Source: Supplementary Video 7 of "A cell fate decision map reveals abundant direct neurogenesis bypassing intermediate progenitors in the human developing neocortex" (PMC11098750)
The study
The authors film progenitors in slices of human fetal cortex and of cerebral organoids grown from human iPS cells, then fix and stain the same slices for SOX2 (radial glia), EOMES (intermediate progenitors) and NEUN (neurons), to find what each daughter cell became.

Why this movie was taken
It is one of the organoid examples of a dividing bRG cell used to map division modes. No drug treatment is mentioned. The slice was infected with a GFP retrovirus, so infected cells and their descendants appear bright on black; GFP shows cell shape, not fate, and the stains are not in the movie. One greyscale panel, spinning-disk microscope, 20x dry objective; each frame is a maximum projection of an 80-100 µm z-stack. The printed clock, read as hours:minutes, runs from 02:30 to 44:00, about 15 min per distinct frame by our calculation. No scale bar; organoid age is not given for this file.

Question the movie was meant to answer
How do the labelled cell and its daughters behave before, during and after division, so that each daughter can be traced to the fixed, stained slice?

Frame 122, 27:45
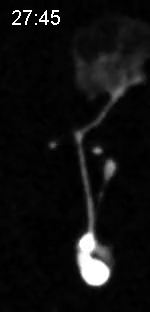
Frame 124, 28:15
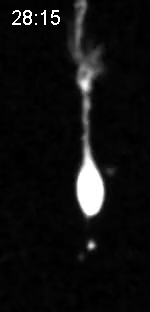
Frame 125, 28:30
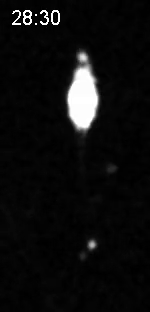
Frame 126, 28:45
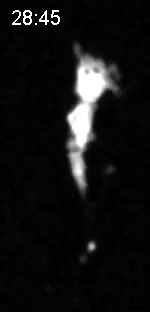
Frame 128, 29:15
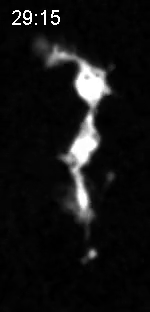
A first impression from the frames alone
The visible leading process is lost during the jump, and both daughters then build processes. Seen: at 28:15 the soma still has a long process running out of view. At 28:30, more than a body length farther on, only a short bulb remains at its front. By 29:15 both bodies carry new branched processes at opposite poles. Known: bRG cells are usually described as keeping the basal process through division, with one daughter inheriting it. Inference: the cell may dismantle or absorb its process just before dividing, so neither daughter would inherit an intact fibre as a polarity or fate cue. It also raises the question of what the soma pulls against in its faster second step. A fibre below detection is the main alternative.

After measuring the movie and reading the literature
Dividing stem cell's arm vanishes, then daughters regrow
In one human brain stem cell in an organoid, the long front arm drops out of view for about one frame as the cell jumps forward to divide, and both daughters soon show arms, but the movie cannot tell whether the arm was pulled in or only thinned until its glow disappeared.

The mechanism cannot be settled here: a membrane label, raw stacks and faster frames would be needed, and none is available. What follows rests on one cell and one division.

The first reader saw correctly. At 28:15 the mother cell has a bright process running off the top of the frame. At 28:30, after a second and longer step (64 then 89 pixels), it is gone from view: its old route falls from about 106-112 grey levels to about 4, which is background. A faint fibre trailing the same cell in the same frame is detected, so a leading fibre that bright should have shown. By 29:15 two bodies have separated, with processes at opposite poles. Repeated frames, background and focus do not explain it, and the paper prints the process-less frame in Fig. 3a.

What the loss means is open. The GFP appears to fill the cytoplasm (inference), so a process that empties could vanish without being dismantled. Of five other movies, one (Video 2) shows a similar one-frame gap, with a distal piece still visible by eye and the front daughter later lying along that direction. That process was only about 14 levels above background and a neighbour crosses it, so the support is weak. Video 6 is weaker, Video 11 does not show the mitotic frames I would need, and Videos 8 and 15 are unreadable for this.

True retraction is nearly as likely. The mother's process had a roaming tip that shortened and lengthened for hours; no beads mark a thinned remnant; and the new front process leaves much of the old route, although the overlap rises again at 29:45. I put thinning at about 50% and retraction at about 42%.

Both behaviours are in print for related cells. Human neuroepithelial cells retract the process and both daughters regrow it; human radial glia keep a fibre that becomes almost invisible and then thickens (PMC5290330). The source paper reports daughters regrowing processes and finds no link between inheritance and fate, which weakens the proposed lost fate cue. It scored inheritance only in asymmetric divisions; this cell made two neurons, so it falls outside that test.

What remains is narrow: whether basal radial glia that divide into two neurons lose their process more often than those that self-renew. The authors' 1,101 organoid divisions could be re-scored for visible loss. What the soma pulls against is not answered, because absence of a visible fibre is not absence of a fibre.

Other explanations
(1) True retraction into the soma and regrowth by both daughters, about 42%. For: no signal or beads above background; the mother's process was not a stable fibre (tip row of the connected component ranged from 80 at frame 45 to 184 at frames 90 and 96 and 18 at frame 123; threshold-based, early rows unreliable); the daughter's front process is growth-cone-like and its overlap with the old route is 0.84, 0.83, 0.43, 0.23 and then 0.48 at frames 126-130 (early values include soma, and the last value rises again). PMC5290330 used growth cones and altered routes as evidence for retraction. Against: the mother's process already had a lamellar tip, so a growth cone is not decisive; everything beyond the bulb must go in one 15-min interval with no intermediate frame. (2) Process out of z-range or crop, under 5%: projection spans 80-100 um and the missing part adjoins an in-focus soma. (3) Encoding or splice artefact, under 2%: frame 125 fits the trajectory and the paper prints the same frame. (4) Process severed and left ahead, under 5%: no fragment seen.

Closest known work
PMC5290330 (Subramanian 2017), opened in part, is nearest: neuroepithelial cells in human tissue (40 of 40) and week-5 organoids retract the basal process at mitosis and both daughters regrow one; radial glia, including in 10-week organoids, keep a fibre that becomes almost invisible and then thickens. Same: loss from view around division, quick reappearance. Differs: ventricular cells at 4-6 min frames there; here one translocating basal progenitor at 15 min with two neuronal daughters. Left as new: only the cell type and division outcome, in one cell, mechanism undecided. PMC11098750 (source), opened: daughters regrow processes; inheritance does not predict fate. PMC7467727, opened in part: translocation depends on the basal process; extra processes extend and retract after mTOR inhibition; not mitotic loss. PMC6710321 and PMC13652802: search results only, not opened.

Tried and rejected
Line filter for a hidden fibre ahead of the soma: nothing apart from rows containing the clock, while the faint trailing fibre is found. Duplicate-frame and background checks: no artefact. Total GFP as a test of absorption: summed signal falls from about 500k to 415k at 28:30, which does not support simple absorption, but saturation and loss of process beyond the crop make it uninterpretable. Suspicion that Video 6 was the same file: rejected, mean difference 33 grey levels. Overlap of new with old process: weak and not monotonic. Using Video 11 as a counterexample: withdrawn, because the mitotic frames were not viewed and neighbouring fibres overlap. Micrometre speeds not computed, as this file has no scale bar.

